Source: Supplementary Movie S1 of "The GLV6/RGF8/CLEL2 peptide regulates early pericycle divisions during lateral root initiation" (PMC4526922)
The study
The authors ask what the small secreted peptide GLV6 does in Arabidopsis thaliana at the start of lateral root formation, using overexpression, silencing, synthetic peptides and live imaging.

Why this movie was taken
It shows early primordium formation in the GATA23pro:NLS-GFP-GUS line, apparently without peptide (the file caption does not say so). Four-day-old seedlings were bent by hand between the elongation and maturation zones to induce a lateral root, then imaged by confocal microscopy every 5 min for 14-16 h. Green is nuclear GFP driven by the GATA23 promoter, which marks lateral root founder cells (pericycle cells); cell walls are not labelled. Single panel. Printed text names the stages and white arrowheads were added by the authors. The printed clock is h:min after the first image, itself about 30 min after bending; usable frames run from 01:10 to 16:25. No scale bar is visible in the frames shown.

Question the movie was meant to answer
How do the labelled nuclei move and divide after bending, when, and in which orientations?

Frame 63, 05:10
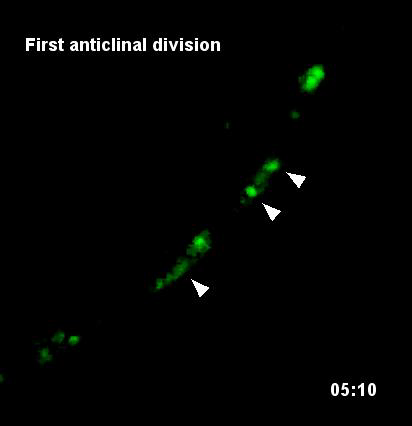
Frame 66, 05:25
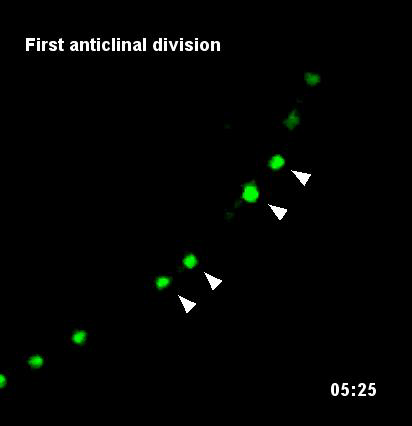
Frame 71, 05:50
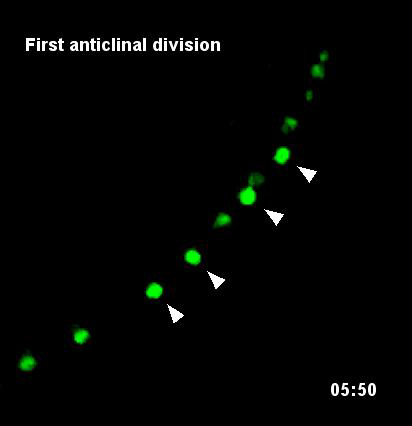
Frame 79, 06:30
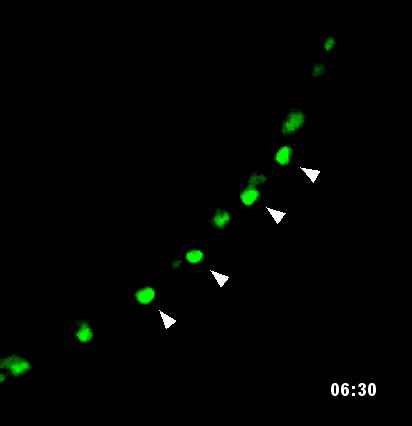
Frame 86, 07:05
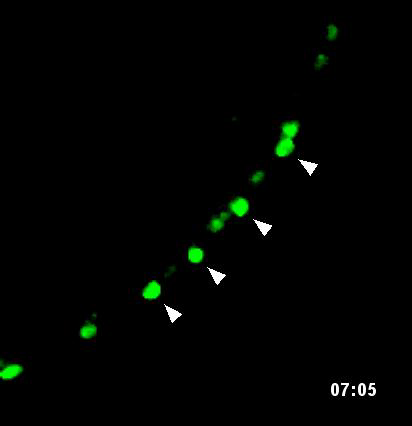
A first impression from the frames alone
Two near-synchronous founders give lineages with different cycle lengths; the upper keeps a ~5 h beat through changes of division plane. Seen: the founders lose compact NLS-GFP about 10 min apart (04:50, 05:00). In the upper lineage, successive losses follow after about 5 h 10 (outer, 10:00), 5 h 35 (inner, 10:25), 5 h 10 (both flank cells, 15:10) and about 5 h 25 (convex-side central cell, near 15:50), whether the division is along or across the axis. In the lower lineage the outer cell keeps step (10:00), the inner cell waits about 7 h 10 (12:10), and the flank cells have not divided after nearly 6.5 h. Inference: division timing and plane are controlled separately, and one end of the primordium slows from the second cycle on. This could reflect an auxin gradient, a shootward/rootward bias, or position on the bend. Uniform photodamage is a poor explanation because upper cells in the same field keep pace.

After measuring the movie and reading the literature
One half of a young root bud lags
In this one bent root, two neighbouring founder cells start dividing ten minutes apart, and three of four measurable descendants of the slightly later one then fall more than an hour behind their counterparts, a larger example of a lag the authors already report and tabulate.

What could not be tested comes first. Only one root runs past the first division, its shootward end is not marked, and no wall, cell-cycle or auxin marker is present. So the lag is seen, and any cause is untested.

The lag itself is real in this root. Using loss of compact nuclear GFP as the mark of mitosis, the upper founder enters division at 04:50 and the lower at 05:00. A second bright nucleus beside the upper founder could confuse this, but daughter positions assign it to an adjacent file. Upper cells then divide after 310 (outer), 335 (inner), 310 and 310 (flank) and 325 min (one central cell), across both division planes. In the lower lineage the outer cell takes 300 min, the inner 430, and the two flank cells have not divided after at least 385. Thus 3 of 4 matched pairs lag and 1 of 4 does not. The lower flank nuclei remain visible and compact to the end, apart from a brief contact in one.

Several results go against the first reader's stronger reading. One of six upper cells is undivided after 360 min, so the upper beat is not uniform. The lower outer cell was the quickest of all, so the lower end did not slow as a whole. Lower flank nuclei stay flat in area, but one of two upper flank nuclei was equally flat and divided.

The paper already reports the core. Its text says paired founders divide slightly apart and that the lag persists in their daughters regardless of plane; Table 1 gives it for eight untreated roots. Fig. 6C-I appears to show this same root, and its last panel shows the later lineage's flank cells still single. The text does not say that the lag changes size. Published means go from 24 to 54 min by the second round, similarly in both peptide groups, and then do not clearly rise further. The lower inner cell lies about 1.6 SD beyond the published mean, so this root is a late example, not an exception.

Movie 2 shows an initial founder lag in 2 of 2 roots (45-50 and 30 min) but stops before any second division, and there the lower founder on screen leads.

Lineage-dependent cycle length is known more widely: a review quotes 6.0 h for central and 7.2 h for peripheral founder progeny.

I judge the observation accurate and largely reported. The small unreported remainder is that the lag may widen in some descendants rather than stay constant; the per-root times behind Table 1 would settle it.

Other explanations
1. Random cell-to-cell variation with no lasting lineage bias: about 15%. For: one root; the lower outer cell was the fastest; one upper central cell is still undivided at 360 min; founder order on screen is reversed in Movie 2. Against: Table 1 mean lags in 3 of 3 groups.
2. The lower lineage lies toward the primordium edge and is slowing or leaving the cycle: about 35% as a contributing factor (overlaps the main explanation). For: flat area in 2 of 2 lower flank nuclei, outward drift of the outer one (139,301 to about 118,313), no division seen in leftA for 11 h, and a review quoting 6.0 h central versus 7.2 h peripheral interphase. Against: 1 of 2 upper flank nuclei was equally flat and divided; the outer, more peripheral lower daughter divided before the inner one; the movie ends too soon.
3. Missed divisions through depth, drift or overlap: under 3%. Nuclei remain visible, and mitoses last 20-30 min, about 4-6 frames.
4. Local light or mounting damage at the lower end: about 5%, not directly testable. Against: the lower outer cell divided on time at 10:00 and the inner one later completed its division.
5. Wrong founder assigned at 04:50/05:00 because of the adjacent-file nucleus: about 5%; it would move the two upper second-cycle intervals by 10 min only.

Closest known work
Nearest, opened: PMC4526922 (the source). Same: lineage lag regardless of division plane, mean 24 then 54 min. Left as new: only the size and unevenness of the lag in this root (0 to 105 min, flank at least 75 min), plotted in Fig. 6I but not discussed.
PMC6433717 (opened by keyword, review): cites von Wangenheim et al. 2016 for average interphase 6.0 h in progeny of central founders and 7.2 h in peripheral, average doubling 7.1 h. Same: cycle length depends on founder lineage. Differs: central versus peripheral, not first versus second of a pair. The primary paper was not opened.
PMC13334086 (opened by keyword): 2 to 11 founders per lateral root, variable; no division timing in passages read.
PMC7456154 (gradual founder recruitment; tried, not available): known only by title and citation.
PMC8227676 (opened by keyword) and PMC7296145 (opened by keyword): no lineage timing in passages read.

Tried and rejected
Missed divisions in the lower flank cells (rejected by tracking and blob lists). Wrong founder identity (disfavoured by daughter positions). Apparent loss of the outer lower flank nucleus after 15:35 (tracker failure on contact). Nuclear growth as a sign of arrest (not decisive: 1 of 2 upper flank nuclei also did not grow but divided). A consistent side for the faster founder (order on screen reversed in Movie 2; orientation unknown). Support from gradual-recruitment work (paper not available).

